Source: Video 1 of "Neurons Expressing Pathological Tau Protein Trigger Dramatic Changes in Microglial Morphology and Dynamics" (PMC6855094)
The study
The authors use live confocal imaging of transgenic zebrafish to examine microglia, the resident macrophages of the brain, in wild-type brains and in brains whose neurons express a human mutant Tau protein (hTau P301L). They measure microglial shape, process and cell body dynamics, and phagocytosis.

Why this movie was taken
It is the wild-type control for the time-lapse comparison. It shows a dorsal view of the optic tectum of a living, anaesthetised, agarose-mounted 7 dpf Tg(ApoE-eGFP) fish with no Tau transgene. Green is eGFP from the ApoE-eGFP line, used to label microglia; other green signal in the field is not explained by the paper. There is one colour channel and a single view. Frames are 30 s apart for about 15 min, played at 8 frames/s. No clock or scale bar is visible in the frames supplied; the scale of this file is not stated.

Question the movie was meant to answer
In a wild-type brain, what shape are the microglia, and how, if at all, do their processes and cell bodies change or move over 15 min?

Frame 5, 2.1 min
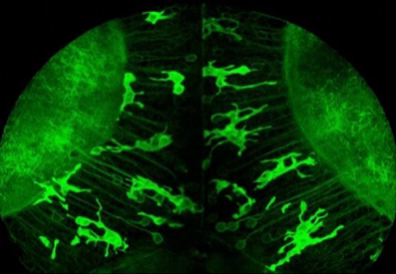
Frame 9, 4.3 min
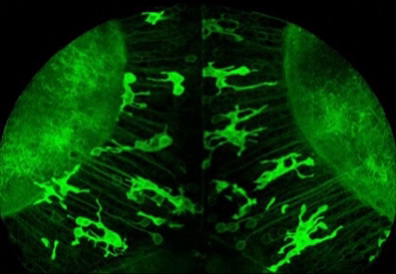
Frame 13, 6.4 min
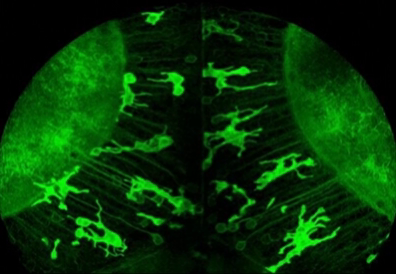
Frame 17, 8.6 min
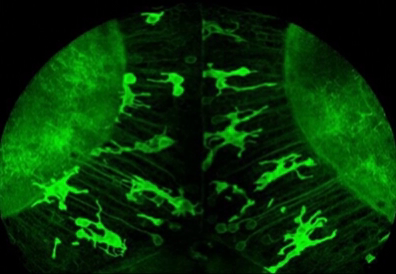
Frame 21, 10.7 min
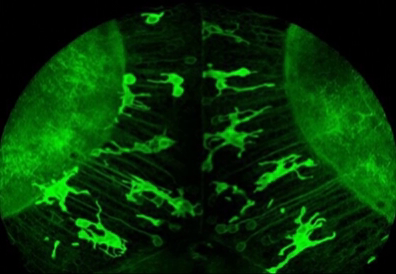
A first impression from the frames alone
Separate bright islands appear first and are later joined to a cell, in at least four microglia. Seen: a fragment behind the star-shaped cell becomes the foot of its posterior arm by about 5.4 min; a fragment joins a finger of the posterior cell by 2.1 to 2.7 min; beads along the neuropil border link into an arm by 12.3 min; and a bead near the neuropil is joined by a thin line from the elongated cell by about 14 min. Inference: an arm may first reach out as a thread too thin to see with a swollen tip, then fill with cytoplasm from base to tip. Otherwise arched arms may sink or rise into the imaged depth. The repeat across cells makes this a testable growth mode.

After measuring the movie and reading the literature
Microglia 'islands': one is a swollen tip
Of four bright spots said to appear apart from brain immune cells and join them later, two were attached all along as swollen process tips and two are too faint or too hidden to decide.

Microglia in the living fish brain constantly push out and pull back processes. The first reader saw bright islands in four cells that seemed to appear apart and be joined later, and proposed growth through an unseen thread. What cannot be tested here comes first: with one channel and no depth, neither cytoplasm flow nor arms rising and sinking can be settled.

In 2 of 4 cells there was no island. The star cell's arm ends in a tip in frame 1, a bulb in frame 2, and from frame 3 the bulb moves out on a thin neck. The neck reads 20-31 grey levels with flanks of 2-13; when it is cut in software, the best detour is only 6-11, in 7 of 7 frames. It is hidden only by display brightness. The posterior finger swells while plainly attached. Two real fragments beside that cell have no such link and shrink without joining.

In 2 of 4 cells the appearance stands but is undecided. Beads at the neuropil edge link at frames 23-26; one had a strand at frame 1, and then bright neuropil hides whether any link exists. The elongated cell's bead appears at frame 24, with a link above control error only at frames 28-29, because 1 of 8 control readings gave a margin of 12 levels. It lies toward the midline, not the neuropil.

If islands generally came first, joins should outnumber splits. Across six thresholds they are 19/14, 11/13, 14/12, 12/11, 15/14 and 6/7. Only the lowest leans toward joins; the tau movie is balanced or leans to splits. A wild-type cell in 3D grows a bulb attached, by eye.

Filling from base to tip is not supported in the star arm. Its distal box rises from 6019 to 10336 between frames 8 and 10, when a second process of the same cell bends down and meets it. The box may include that process, and the proximal arm brightens too, later, so fusion or flow is only a guess from one event.

The paper reports extension and retraction; Fig. 1J shows the star foot and edge arm as 15-min gains without comment. Bulbous-tipped and filopodia-like processes moving over minutes are published for zebrafish spinal microglia (PMC4553390), and thin and thick extensions for tectal microglia (PMC9674339). I conclude that the firm cases are known behaviour made strange by display scaling, and the other two need 3D membrane imaging.

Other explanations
1. Arms entering or leaving the imaged depth: about 50% for the edge, 30% for the elongated cell, under 5% for the star. For: 2 of 2 isolated pieces shrink or fade unjoined, texture match falls, joins and splits balance. Against: star bulb advances stepwise with neck in view. Not testable with one plane or projection.
2. Pieces of other cells: under 5% for the four named; one other bead does belong to another cell.
3. Drift, compression or noise alone: under 5% for the star, about 10% for the early elongated link.
4. A general island-first growth mode: about 3%; no consistent excess of joins. The 19/14 count at the lowest threshold leans its way and is the only clear lean in this movie.

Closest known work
PMC4553390 (passages opened), nearest: zebrafish spinal microglia have filopodia-like and bulbous-tipped processes that extend and retract over minutes. Same: shape and time scale. Differs: spinal cord, no neck measurement.
PMC9674339 (passages opened): zebrafish tectal microglia have thin fast actin filopodia and thicker microtubule branches; phagosomes form at branch tips. Same: tissue, thin and thick arms. Differs: membrane label, 3D, younger fish.
PMC6855094 (source, opened): constant extension and retraction.
PMC5783715 (not opened; abstract): mouse microglia extend and retract processes.
Left as new: only one arm thickening as a second arm meets it, not described in the passages read.

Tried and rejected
First census without drift correction counted flickering necks repeatedly; replaced by a check. Component counts in Video 5 include grid, scale bar and clock, so it is judged by eye. Speed in micrometres not computed: no scale in the file. Videos 3, 4, 6, 7 are tau fish and were not opened. My first draft said islands are 'mostly' attached tips; narrowed to 2 of 4. Three searches found nothing closer; the cAMP filopodia paper cited in PMC9674339 was not found.

